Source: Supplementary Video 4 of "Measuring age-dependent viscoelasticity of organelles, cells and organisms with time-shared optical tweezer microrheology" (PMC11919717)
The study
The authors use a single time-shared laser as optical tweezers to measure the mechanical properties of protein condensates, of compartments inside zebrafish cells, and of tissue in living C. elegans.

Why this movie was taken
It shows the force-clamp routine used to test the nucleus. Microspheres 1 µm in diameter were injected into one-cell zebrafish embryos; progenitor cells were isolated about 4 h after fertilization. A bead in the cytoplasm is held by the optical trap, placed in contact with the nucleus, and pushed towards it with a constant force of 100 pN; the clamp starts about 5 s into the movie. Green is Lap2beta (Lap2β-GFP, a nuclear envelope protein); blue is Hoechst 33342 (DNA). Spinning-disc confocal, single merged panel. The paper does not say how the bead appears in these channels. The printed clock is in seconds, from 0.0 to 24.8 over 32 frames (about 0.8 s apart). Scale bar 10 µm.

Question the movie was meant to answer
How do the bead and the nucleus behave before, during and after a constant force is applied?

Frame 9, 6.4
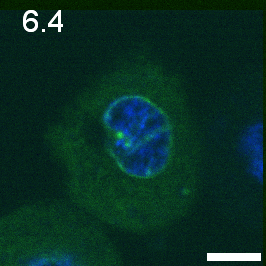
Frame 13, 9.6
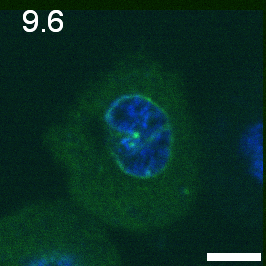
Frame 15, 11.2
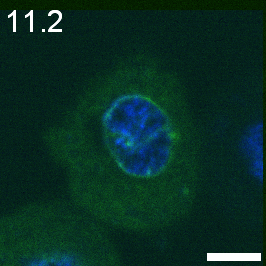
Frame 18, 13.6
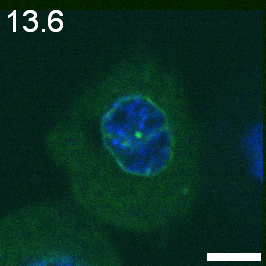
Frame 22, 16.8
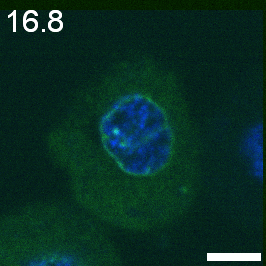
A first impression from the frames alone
The bead most likely enters the nucleoplasm through a hole too small or brief to see. Seen: the bead outruns the Lap2β-lined funnel at 10.4 s, the near rim has largely closed by 11.2 s, and the bead then returns to mid-nucleus with no resolvable Lap2β sleeve. No Hoechst signal spills out in this section. Inference: a 1 µm object crossed the envelope and the gap closed within about a second. Lap2β marks the inner membrane and is anchored to lamina and chromatin, so a thin Lap2β-free membrane tube or pocket around the bead is a serious alternative.

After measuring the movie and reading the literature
Bead pops into nucleus through unseen opening
In all three movies that show it, a one-micrometre bead pushed against a zebrafish cell nucleus suddenly jumps inward; in the one cell where the envelope protein is tagged, no coat of it can be measured on the bead, which fits the envelope break the authors already report but does not exclude a bare membrane pocket or strand.

The question is how a one-micrometre bead, pushed at constant force, gets from the cytoplasm to the inside of a zebrafish progenitor nucleus. The tests that would decide it, a membrane dye, a fast leak reporter or electron microscopy, are not available here. 

The jump is real. The bead creeps inwards in a Lap2b-lined dent for five frames, then travels about 7 um in two frames to the far rim, leaving the dent behind. A sudden jump occurs in 3 of 3 movies that show insertion. The first reader put closure of the near rim too early: about 40% recovered at 11.2 s, mostly by 12.8-13.6 s. In Video 3 the dent lasts tens of seconds, so quick closure is not general. 

Does the bead carry envelope? Its green signal is 4752 in the cytoplasm, 5830 at the dent tip and 4945 later inside; a full shell at normal Lap2b density should add roughly 1300-2100. In this one cell, any shell holds less than about 30% of normal Lap2b. The measure is blind to membrane without Lap2b, and motion hides the crossing itself. Hoechst does not spill. 

Video 5, one cell with soluble nuclear GFP, is the best independent view. After entry the bead draws the far side into a GFP-filled point; then it sits back at its starting place, joined to the nucleus by a GFP-filled cone that was absent before entry. It did not slip freely out the way it came. That fits an opening closed over the bead, but also a bead wrapped in or stuck to membrane. Its later return to the tip of a second dent speaks for the latter. Nuclear GFP shows no step at entry (about 1% or less), but a plugged opening lasting under a second would hardly be detected. 

The bead's return, 7.6 um towards the former dent tip with chromatin almost still, would need an elastic link if the trap had already gone back to its start, as in the authors' trace. Trap position is not recorded, so this is inference. 

The source paper already gives the main reading: Extended Data Fig. 7 labels 'NE break', and Supplementary Text 3.2 finds no lasting leak. Supplementary Fig. 25 and Extended Data Fig. 8 were not opened as images. Work on curvature thinning the lamina and on deep dents that seldom rupture makes both readings plausible. I judge brief rupture about 60% likely and a wrapped or tethered bead about 33%.

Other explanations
(a) Membrane-wrapped bead, with or without a thin Lap2b-poor strand to the entry site, about 33%. FOR: the second dent in Video 5; the bead returns 41 px (about 7.6 um) from the far rim towards the former dent tip while chromatin hardly moves. ED Fig. 7c shows the trap going back to its start when the clamp ends, so the return may be untrapped, which would need an elastic link; Video 3 shows a similar return. AGAINST: trap position is unknown in these frames; the averaged Lap2b image shows no strand between entry site and bead, though a Lap2b-free strand would be invisible. 
(b) The trap carries the bead back: not excluded, and it removes the strand argument. The one-frame dent at the entry site at 16.0 s (Lap2b edge in by 6-9 px, bead still at x=133, Hoechst edge unmoved) may be the trap crossing the rim to recapture the bead, or a pulled strand. This concerns the return, not the entry. 
(c) Bead slips above or below the nucleus or rides in an old fold, about 7%. FOR: this nucleus has Lap2b folds, single planes cannot settle depth, and the bead dims in frames 14-17. AGAINST: it tents the far rim, is in focus with the nuclear midplane later, and in Video 5 deforms the nuclear GFP outline on both sides. 
(d) Display or splicing artefact: not supported; frame differences and background are even.

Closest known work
Nearest: PMC11919717 (source; opened by passages and two figures): same event, same reading (envelope breaks, bead enters, no lasting leak). Left as new: only a measured limit on Lap2b around the bead in one cell, the slower closure time, and the GFP cone in Video 5. 
PMC8928808 (opened, passages): curved tips dilute lamin-B and AFM tips rupture nuclei; same idea of a thinned curved patch giving way, but no object passes inside and Lap2b is not followed. 
PMC9376816 (opened, passages): nuclei dent deeply around slender posts, with rupture in about 5%; supports denting without rupture, but posts stay outside. 
PMC8657813, PMC9617480, PMC8032717, PMC12560078 (abstract openings only): rupture repair, needle penetration and nuclear indentation. Eight searches found no other trapped bead carried into a living nucleus.

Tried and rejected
First tracking pass picked wrong spots (label offset in the contact sheet); its bead values were discarded (replaced by). A late rise in Video 5 cytosolic GFP in one box looked like leak, but rings round the nucleus stay flat and the change map puts the rise at the cell's lower-left margin: most likely cell movement. Over the whole of Video 5 nuclear core GFP falls slowly (172.5 to 166.0) with no step at entry; bleaching, focus or a slow loss are not separated. Search for a Lap2b strand: none, sensitivity for a thin tube not shown. Absence of leak as proof of no hole: rejected; a rough estimate (assumed D 10 um2/s, radius 0.5 um, nucleus 1000 um3) gives about 2% loss per second, near the detection limit, and the bead plugs the hole.

